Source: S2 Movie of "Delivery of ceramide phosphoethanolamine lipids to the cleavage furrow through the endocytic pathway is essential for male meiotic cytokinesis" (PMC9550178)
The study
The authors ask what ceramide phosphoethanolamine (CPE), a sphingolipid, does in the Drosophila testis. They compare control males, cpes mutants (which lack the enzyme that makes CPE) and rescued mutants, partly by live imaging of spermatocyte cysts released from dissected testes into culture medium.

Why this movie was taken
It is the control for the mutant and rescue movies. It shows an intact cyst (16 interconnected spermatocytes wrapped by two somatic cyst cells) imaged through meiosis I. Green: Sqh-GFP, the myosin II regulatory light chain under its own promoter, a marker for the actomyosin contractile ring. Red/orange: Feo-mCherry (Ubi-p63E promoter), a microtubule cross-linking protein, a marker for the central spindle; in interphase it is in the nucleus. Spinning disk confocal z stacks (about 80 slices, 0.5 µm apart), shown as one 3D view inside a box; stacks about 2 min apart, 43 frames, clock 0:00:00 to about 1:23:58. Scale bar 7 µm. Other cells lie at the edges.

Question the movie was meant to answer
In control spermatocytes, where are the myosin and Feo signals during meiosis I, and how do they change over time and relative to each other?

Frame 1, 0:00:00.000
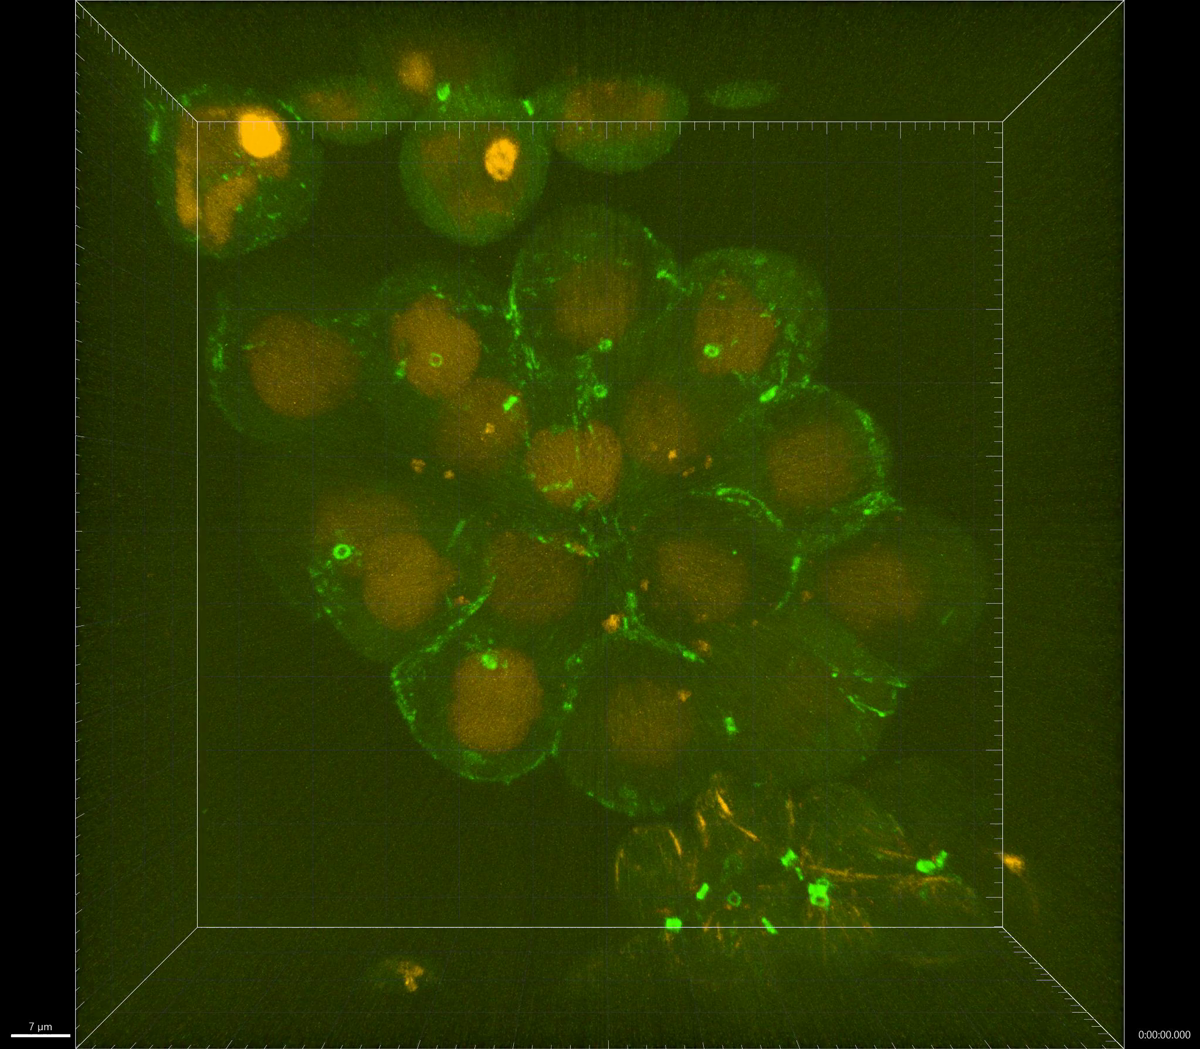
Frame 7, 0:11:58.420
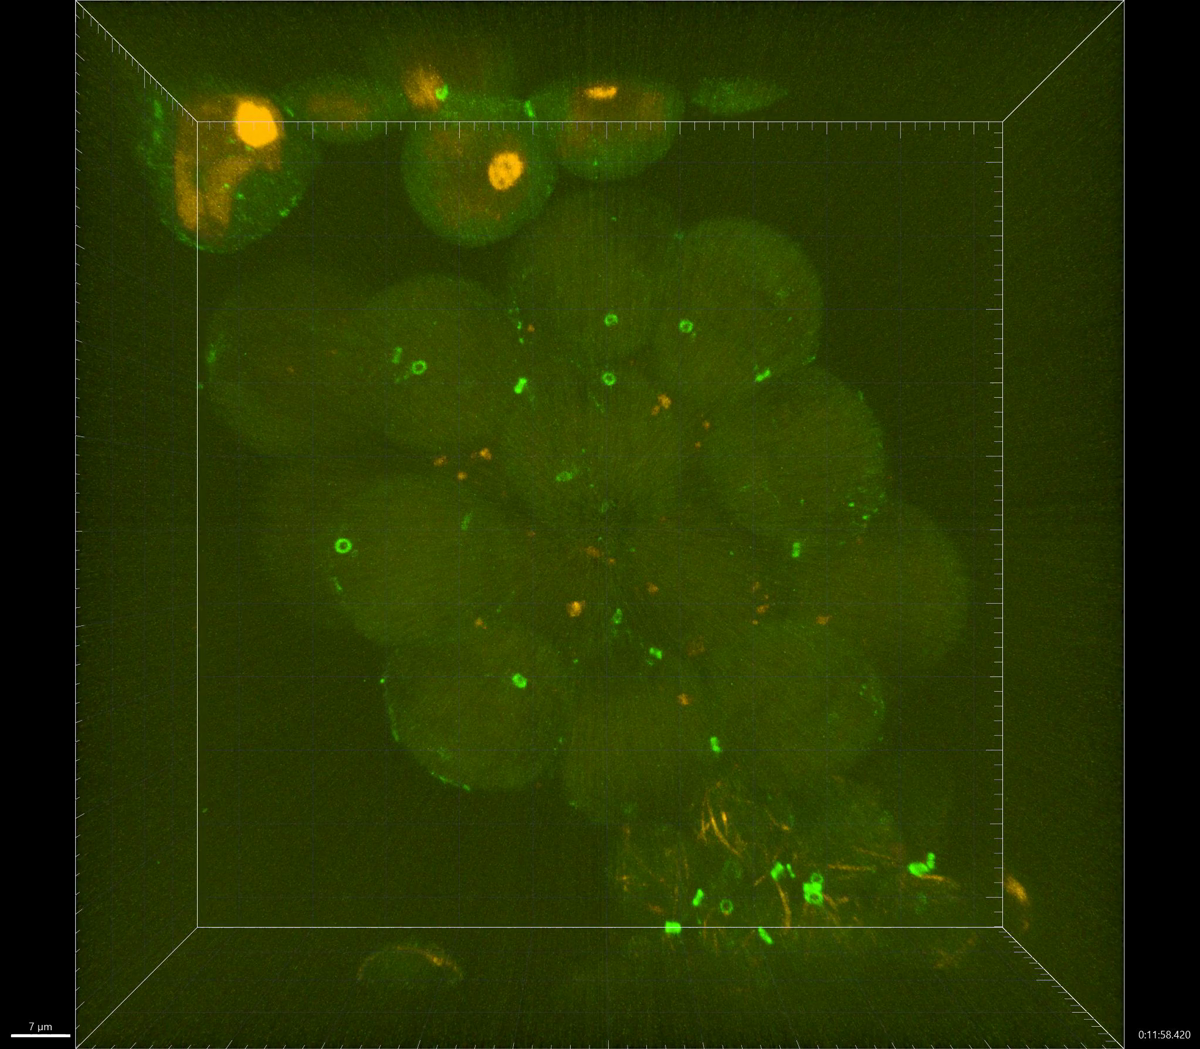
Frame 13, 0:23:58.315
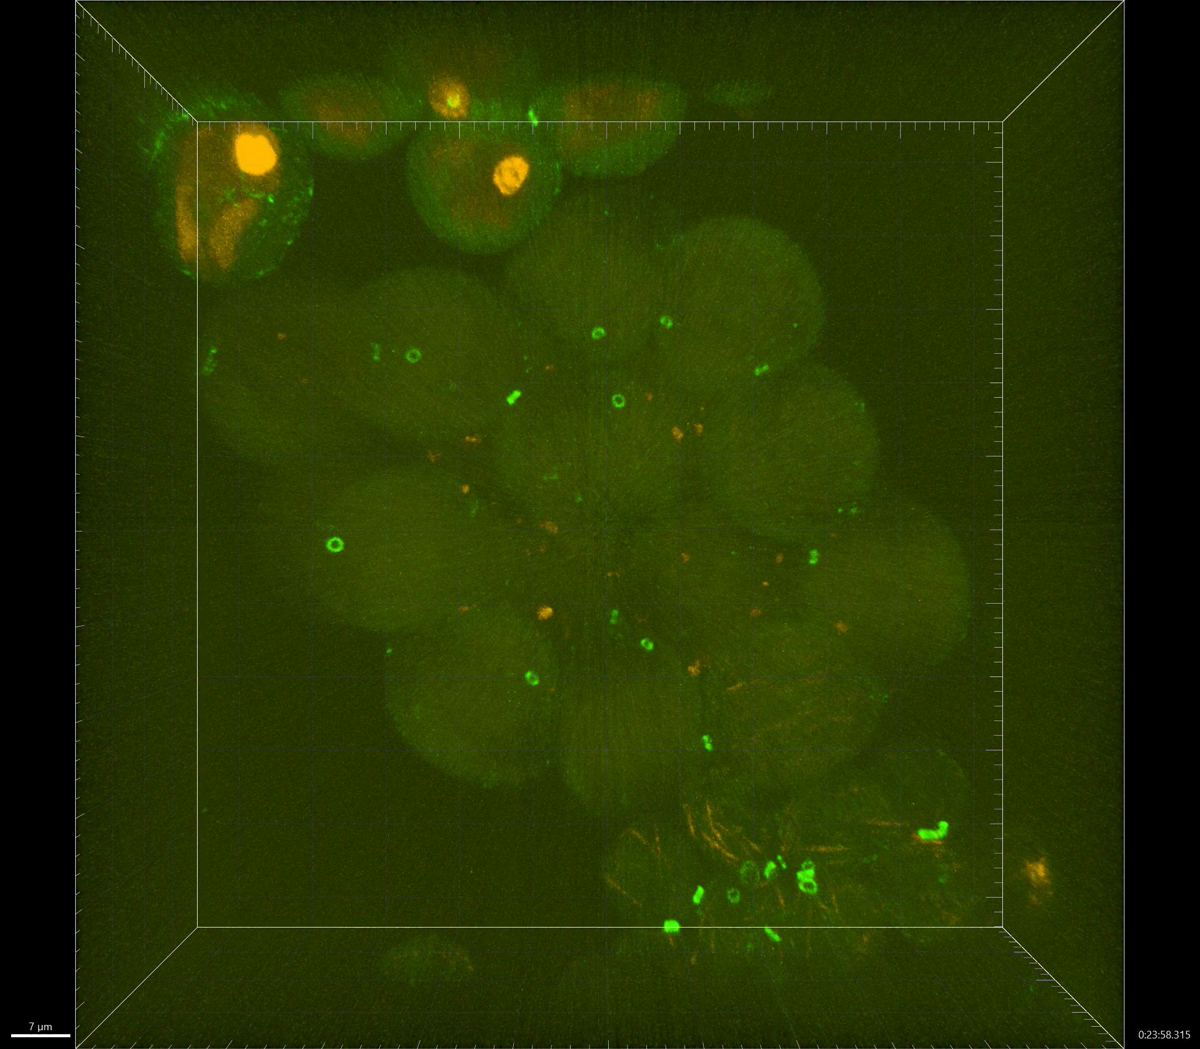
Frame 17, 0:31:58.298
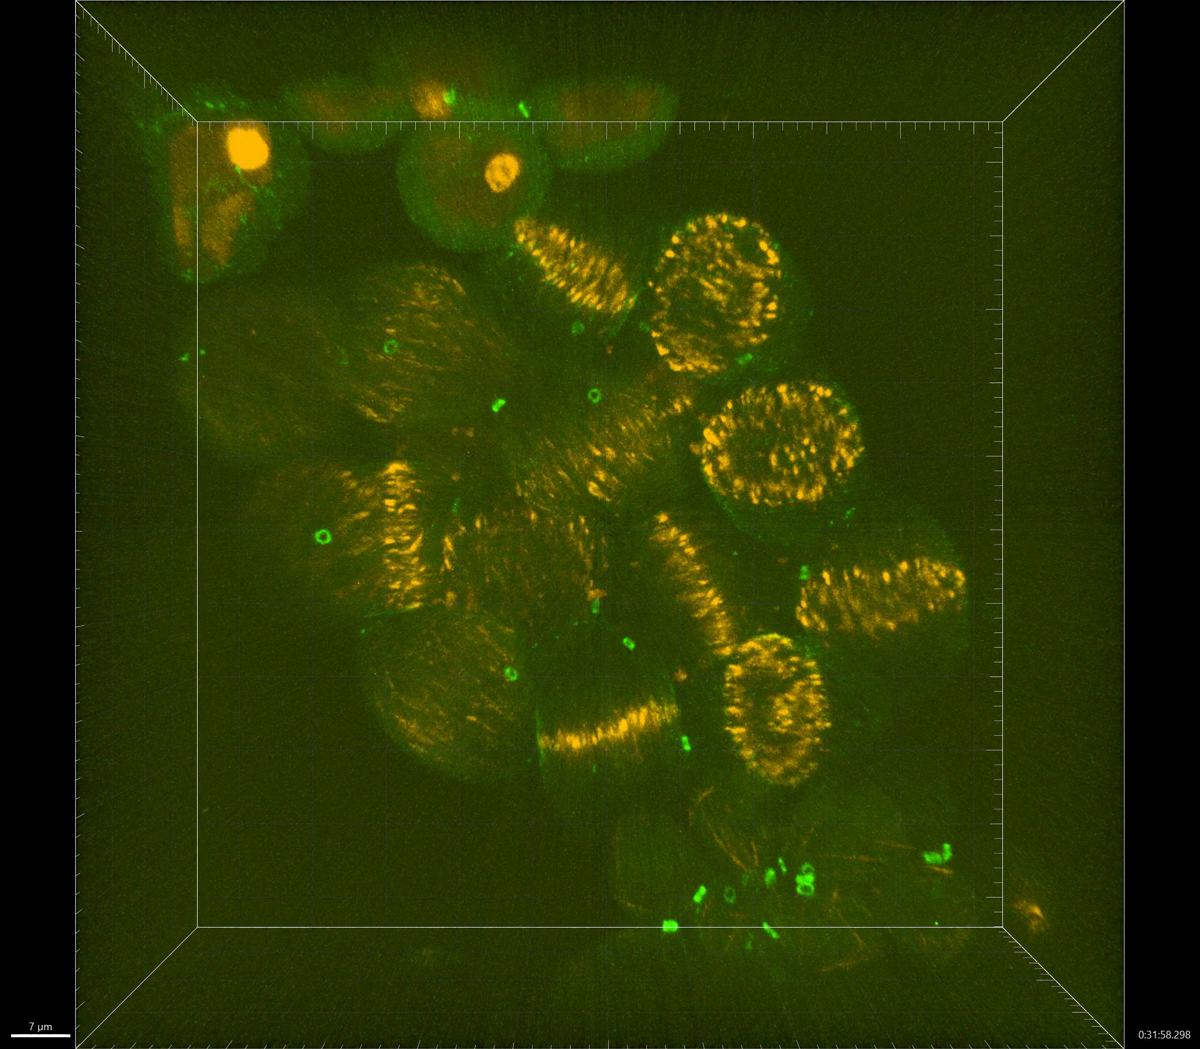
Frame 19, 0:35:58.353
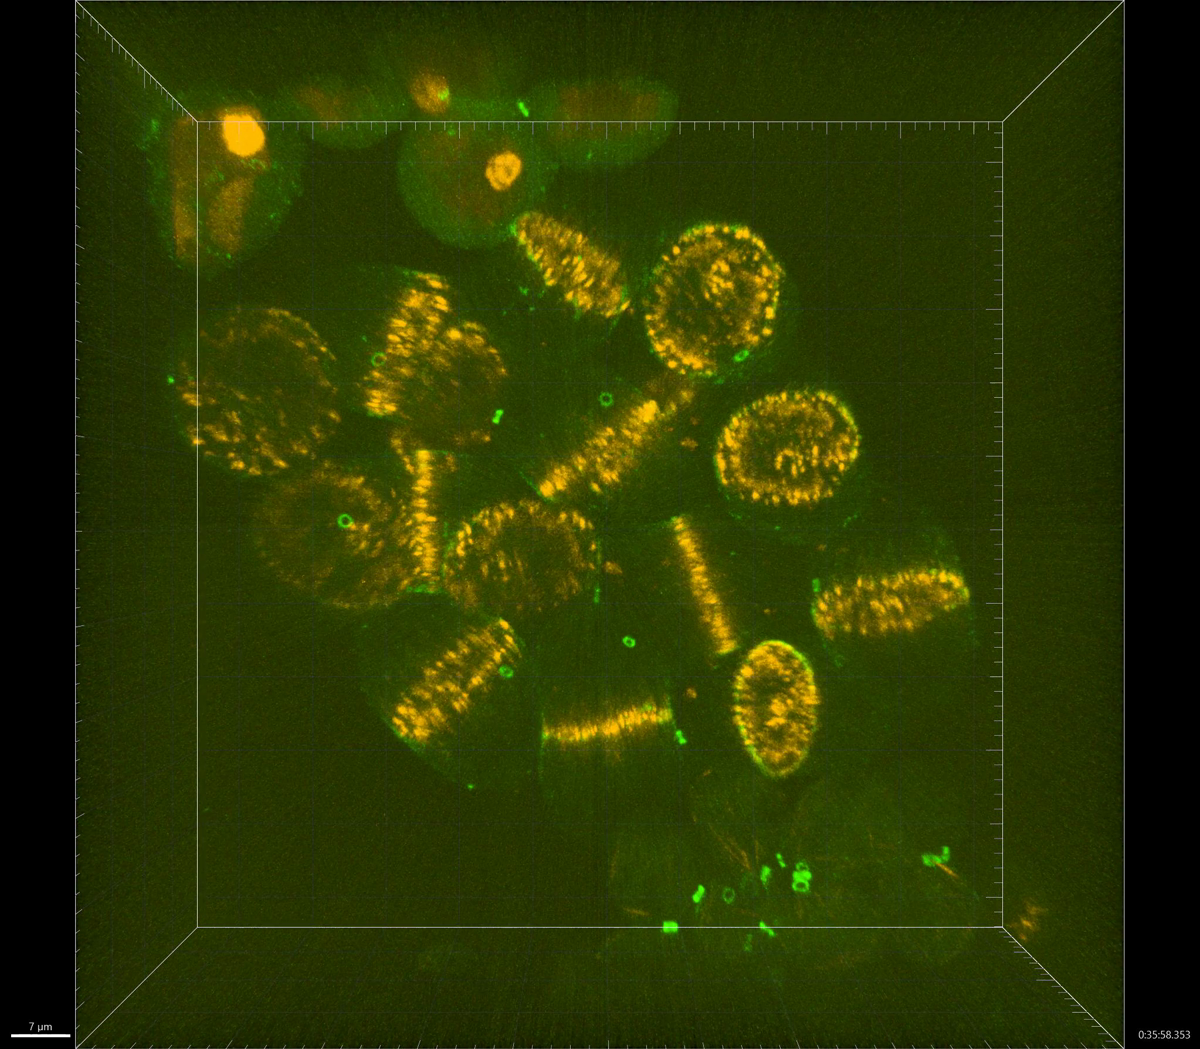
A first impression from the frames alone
Late cells catch up in ring size but not in the timing of Feo loss. Seen: the cell already low in nuclear Feo at frame 1 is first to form Feo filaments (about frame 13) and first to lose equatorial Feo (about frame 33). The farthest cell is late at each step, with bands after about frame 17 and Feo loss around frames 38-40. Its ring closes faster while wide and ends near its sisters' size. Inference: two processes separate here. Ring geometry converges, while the cell-cycle schedule keeps a lag of roughly ten minutes across nuclear release, anaphase and spindle disassembly. Shared cytoplasm evidently does not erase the lag, although it may create the gradient.

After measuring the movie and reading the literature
In one cyst, late cells stay late
In one cyst of 16 connected fly sperm precursors, cells that start dividing a few minutes late are still a few minutes late about an hour later, and their rings end up alike mainly because all of them slow near the same final size.

First, what was not or could not be tested: no canal map, cut canals or cell-cycle reporter exists here, so the cause of the timing differences is unknown; S3 and S5 were viewed, not scored; and the one other cyst where the lag could be measured goes against a constant lag.

Sixteen spermatocytes joined by ring canals are usually described as dividing in near synchrony. In this control cyst all 16 were scored for release of Feo from the nucleus, first Feo filaments and loss of Feo from the ring. The cell beside the filamentous cyst leads; the cell on the far left is last in two events and one of the last three in nuclear release. In 12 cells without badly overlapping regions, nuclear release predicts Feo loss an hour later (rho 0.98, slope 1.03); in all 16 rho is 0.83. The step from nuclear release to Feo loss takes 64.2 +/- 1.2 min. First-to-last lag is 6-9 min. Correcting for nuclear brightness leaves rho 0.94 and 0.77. The order is real.

The reader's second claim, that ring geometry catches up as a separate process, is mostly not supported. In 11 measurable rings the diameter spread shrinks at a given clock time (SD 14.8 px at frame 23, 3.7 px at frame 29), but the time at which rings pass 100 to 70 px stays spread by 1.9-2.3 min SD, near that of Feo loss. The last cell closes fastest at frames 27-29, but not at frames 22-25 and not at matched size. Rings look alike because all slow near one size, a shape already plotted in Fig 4C. One hint remains: the last cell's lag is 6.4 min at 70 px and 9.1 min at Feo loss.

Other cysts limit the claim. In the rescue cyst the order roughly holds (5 clean cells, one swap) but late cells take longer: 40-58 min from filaments to Feo loss, the spread growing from about 16 to 28 min. In control S8 the order holds moderately (16 cells, rho -0.53, p=0.04). So late cells tend to stay late in the cysts scored; that they stay late by the same amount is shown in one cyst.

Timing varies across the field for nuclear release and Feo loss, not clearly for filaments. A signal through canals, inherited differences or dissection could each do this. The reader's remark that shared cytoplasm does not erase the lag fits, but was not tested.

Intact cysts were already known to progress 'almost synchronously' with uniform durations (PMC5957430). What is left is a per-cell order that persists, a modest addition.

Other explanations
1. Reader's version, ring geometry converging apart from the schedule: diameter spread shrinks and cell A shows a small hint (above), but timing spread does not shrink across 11 rings. About 15%.
2. Depth, brightness or threshold creates the order: dim, deep A would cross the nuclear threshold early, not late; normalising brightness leaves rho 0.94 (12 cells) and 0.77 (16). About 5%. Filament onset is the most exposed of the three measures.
3. Source of the offset, a signal across the cyst (canals or the neighbouring cyst): a spatial plane fits nuclear loss (R2 0.50, p=0.009) and Feo loss (R2 0.63, p=0.001) but not clearly filaments (R2 0.32, p=0.08). One projected cyst; open, about 30%.
4. Source of the offset, dissection, light or coverslip contact: not excluded; the order exists at frame 1. About 20%.
5. Late cells run slower as well as starting later: fits S4 (5 cells), not S2 (slope 1.03). Open for other cysts; cells moved and overlap in S4.

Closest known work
Nearest: PMC5957430 (opened at keyword passages). Intact spermatocyte cysts, up to 16 cells 'almost synchronously' through meiosis I and II; meiosis I 58 +/- 6 min, 13 cysts; similar dynamics within a cyst. Same: near synchrony and uniform duration. Left as new: rank and lag of each cell followed from step to step, in one cyst; the passages read give no such order.
PMC8870657 (opened at keyword passages): review; cysts divide in synchrony, ring canals may help synchronise meiotic entry. No within-cyst lag in the passages read.
PMC9550178 (source, opened): constriction curve, Fig 4C.
PMC6070716 (title and abstract only): somatic ERK keeps spermatogonial mitoses synchronous; a different stage.

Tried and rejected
First ring pass mis-measured large discs; redone by maximum caliper on 11 cells; an earlier run gave no output. The absolute filament threshold ranks G first, an overlap artefact; half-maximum used alongside. Cells I and J overlap: plate = I was chosen from lateral position after separation, and it agrees with the order, so it is not independent; I is in the 12, J is not. S4 automatic onsets: 8 cells give rho about 0.69 with Feo loss, 5 clean cells 0.9 (one swap), by hand; j, a and i are contaminated by neighbours (by eye j starts near frame 12), so their intervals (66, 37, 56 min) are not used. Faster constriction of late cells at matched size: not found. A fixed 64 min timer for all cysts: dropped because of S4. No search found a paper on division order within a male cyst (titles and abstracts only).

